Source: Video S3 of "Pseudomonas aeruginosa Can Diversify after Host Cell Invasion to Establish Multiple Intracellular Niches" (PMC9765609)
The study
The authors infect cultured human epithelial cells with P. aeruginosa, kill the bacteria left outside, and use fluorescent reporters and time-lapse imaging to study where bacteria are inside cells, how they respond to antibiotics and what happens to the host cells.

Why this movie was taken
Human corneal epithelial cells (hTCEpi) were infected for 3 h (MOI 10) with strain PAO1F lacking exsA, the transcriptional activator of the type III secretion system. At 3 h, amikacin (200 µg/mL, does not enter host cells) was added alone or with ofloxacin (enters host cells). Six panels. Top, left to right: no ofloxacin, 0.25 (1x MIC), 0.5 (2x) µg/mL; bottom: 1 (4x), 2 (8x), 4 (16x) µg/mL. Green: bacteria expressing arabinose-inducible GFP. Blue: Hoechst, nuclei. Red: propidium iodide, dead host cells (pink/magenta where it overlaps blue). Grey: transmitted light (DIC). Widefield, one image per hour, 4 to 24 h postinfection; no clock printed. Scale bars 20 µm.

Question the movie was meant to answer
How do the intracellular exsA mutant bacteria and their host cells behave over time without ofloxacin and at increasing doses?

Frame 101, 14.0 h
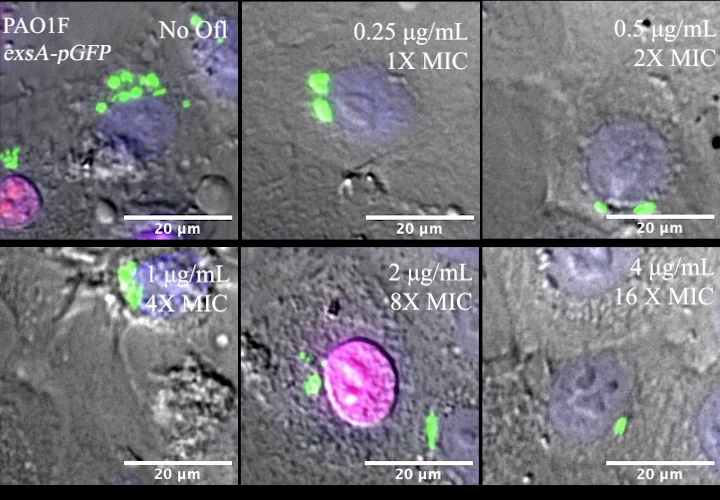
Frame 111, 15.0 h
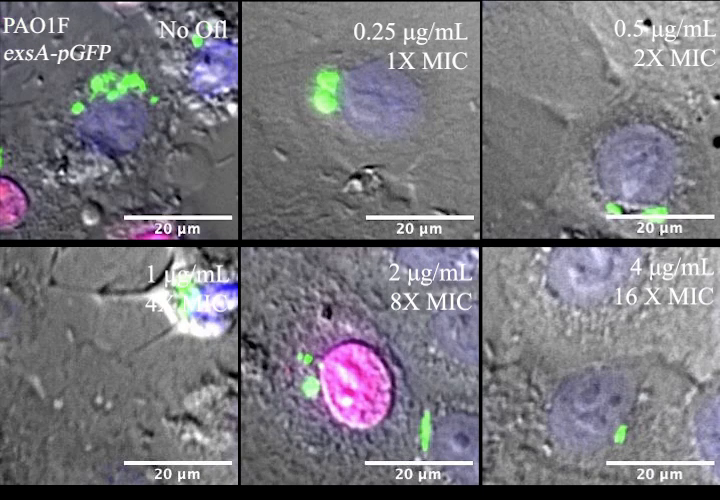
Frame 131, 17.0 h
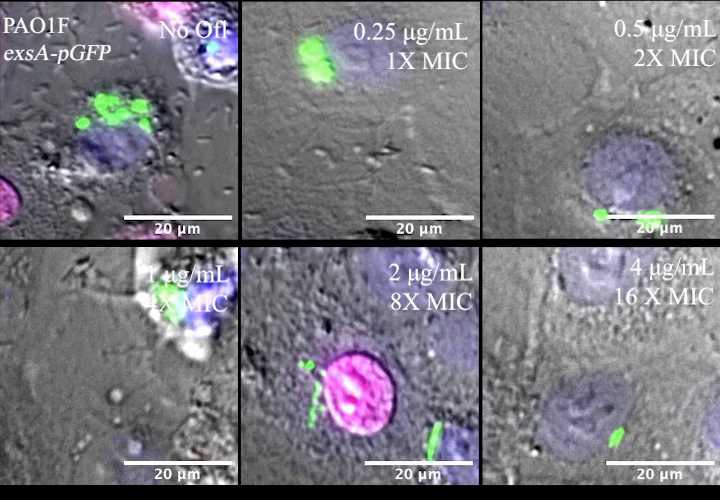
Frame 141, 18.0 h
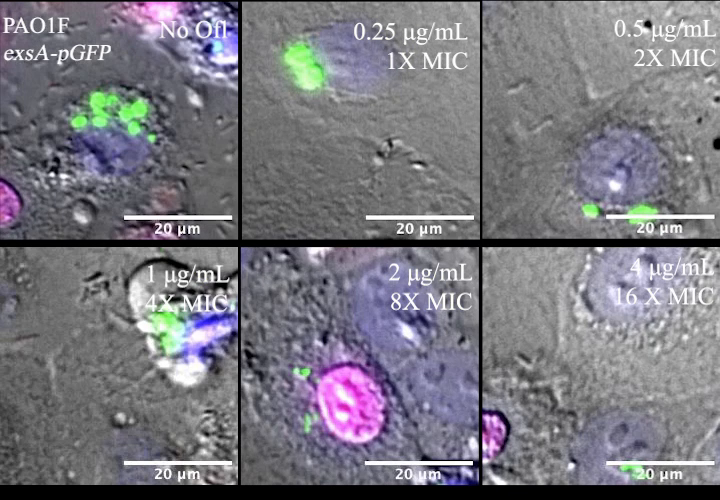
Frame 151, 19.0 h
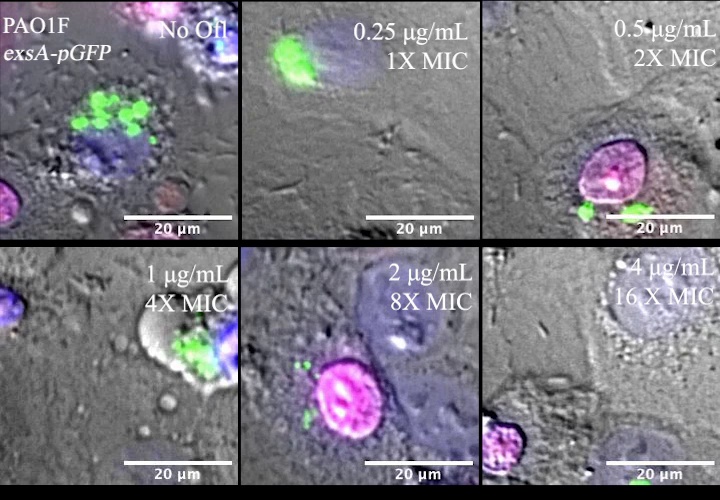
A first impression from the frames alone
Host death is uncoupled from visible bacterial load. Seen: the 8x cell loses membrane integrity by 14 h with two small foci and the 2x cell by 19 h with two compact foci, while the cells with the largest clusters (no drug and 1x) exclude propidium iodide to 24 h. In both deaths the cell stays spread and the nucleus shrinks sharply within one hourly interval, which fits lytic death. Inference: vacuole damage, bacterial lysis products released by the antibiotic, drug toxicity or host cell state may set timing more than number does. Antibiotic-damaged bacteria could even be more inflammatory than intact growing ones. Few cells and no uninfected controls make this a lead only.

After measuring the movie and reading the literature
Lightly infected cells can die first
In this film three lightly infected cells, one of them without ofloxacin, die while two cells packed with bacteria stay alive, but with only seven followed cells this does not show that bacterial number is irrelevant, and it speaks against ofloxacin being needed.

What the film cannot test comes first: it has no uninfected cells, no uninfected ofloxacin-treated cells and no reporter of vacuole damage, and it holds seven infected cells I could follow.

P. aeruginosa lacking exsA stays in vacuoles of corneal cells, and the question is whether visible load predicts when a cell dies. The events described are real. The 8x cell takes up propidium iodide between 13 and 14 h with about 11 um2 of bacteria, and its nucleus shrinks from 330 to 188 um2 in that interval. The 2x cell does so between 18 and 19 h with about 15 um2, nucleus 154 to 100 um2. Both stay spread, which fits lytic death but does not identify it. The no-drug and 1x cells reach about 72 and 66 um2 without dye uptake by 24 h, though nothing in the 1x panel proves the dye is visible there.

The comparison left out other cells. A no-drug neighbour with one 5 um2 focus dies between 13 and 14 h with the same shrunken nucleus. So low-load death occurred without ofloxacin, 1 of 1, with the caveat that the frame cuts that cell. The 16x cell, low in load and highest in dose, is not seen to die. The 4x cell, with slightly more bacteria than the 1x cell at 13 h, rounds up and takes up dye strongly at 23 h. In all, 3 of 4 deaths came at low load and both heaviest cells survived, but 0 of 2 other movies repeat that order, and their reporters do not mark all bacteria. Green area also rises with GFP accumulation, not number alone.

Against my own reading, the dying cells already had fewer bacteria than the heavy survivors at 13 h, so survivor bias is not a full account. Chance among so few chosen cells remains sufficient.

The source paper weighs against the drug: Fig 8A has untreated infected wells dying most and 100x least, with the visible share of occupied cells unchanged in 8B. Fig 7A shows these cells only up to 12 h. The nearest paper followed 862 exsA-invaded cells and found death over a broad range of times, partly dependent on caspase-4; what is left as new is a per-cell load comparison, which seven cells cannot settle.

Best reading: ordinary variation in death timing (0.75). A load-independent trigger such as vacuole rupture is possible; bacteria are looser after dye entry in 2 of 3 low-load deaths, never seen before it, so cause and consequence cannot be ordered.

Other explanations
Not mutually exclusive with the best explanation.
1. Ofloxacin-damaged bacteria are more inflammatory. Needed test: untreated low-load cells should not die; 1 of 1 did. Fig 8A: untreated exsA-infected wells die most (about 0.64 at 20 h, about 0.38 at 1x-16x, about 0.25 at 100x). Not excluded per bacterium. 0.05.
2. Ofloxacin toxicity. Needed test, uninfected treated cells, is absent; Fig 8A order and the surviving 16x cell speak against. 0.03.
3. A vacuole-damage or host-state switch independent of number. For: foci are looser in the first frame after PI in 2 of the 3 low-load deaths (8x and neighbour), not in 2x; CASP4 knockout delays exsA death. Against: loosening is never seen before PI, so may be consequence. No damage reporter. 0.15.
4. Hidden load, GFP-negative, out of focus or out of frame. Not excluded; 0.15.
5. Missed PI in the 1x cell: no positive object in that panel, but its nucleus stays dim and unshrunken-looking; area under the label and cluster cannot be measured reliably late. 0.05-0.1.

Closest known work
Nearest, PMC10597407 (opened): same cells, exsA mutant with arabinose GFP, amikacin only; 862 exsA-invaded cells die over a broad range of times, morphology suggestive of pyroptosis, partly caspase-4 dependent. It already covers variable timing of death from vacuolar bacteria. Left as new: only the per-cell pairing of visible load with death, and the ofloxacin setting; in the passages read GFP area is summed over live cells.
PMC8853526 (opened): pipeline recording GFP area and PI time in each cell; replication and delayed death coincide at strain level. Differs: T3SS effector mutants, no ofloxacin.
PMC5097160 (opened): Salmonella in macrophages, load scored when each cell turns PI positive, timing of lysis varies widely. Differs: organism and cytosolic niche.
PMC5319838 (abstract opening only): M. tuberculosis, large aggregates kill more than the same number in small ones. PMC7314798 not opened.

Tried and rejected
Fixed-threshold nuclear area showed only 17% shrinkage in 8x and an apparent increase in 2x, because PI halo and brighter Hoechst inflate the mask; replaced by a half-maximum contour, which itself fails at 8x 19 h by merging a neighbour. Red channel alone mixes DIC with PI. Whole-panel green totals include neighbours (half of 8x at 13 h), so foci were separated. My first reading that green area stops at death is not uniform: 8x foci go 10.7, 6.1, 7.6, 11.2, 6.4, 3.2, then about 2 um2; the neighbour's rises as it loosens; 2x stays about flat. No correlation statistic: 7 cells, three leaving or touching the frame edge. Searches 23, 24, 29, 30, 34, 35 gave no direct match.

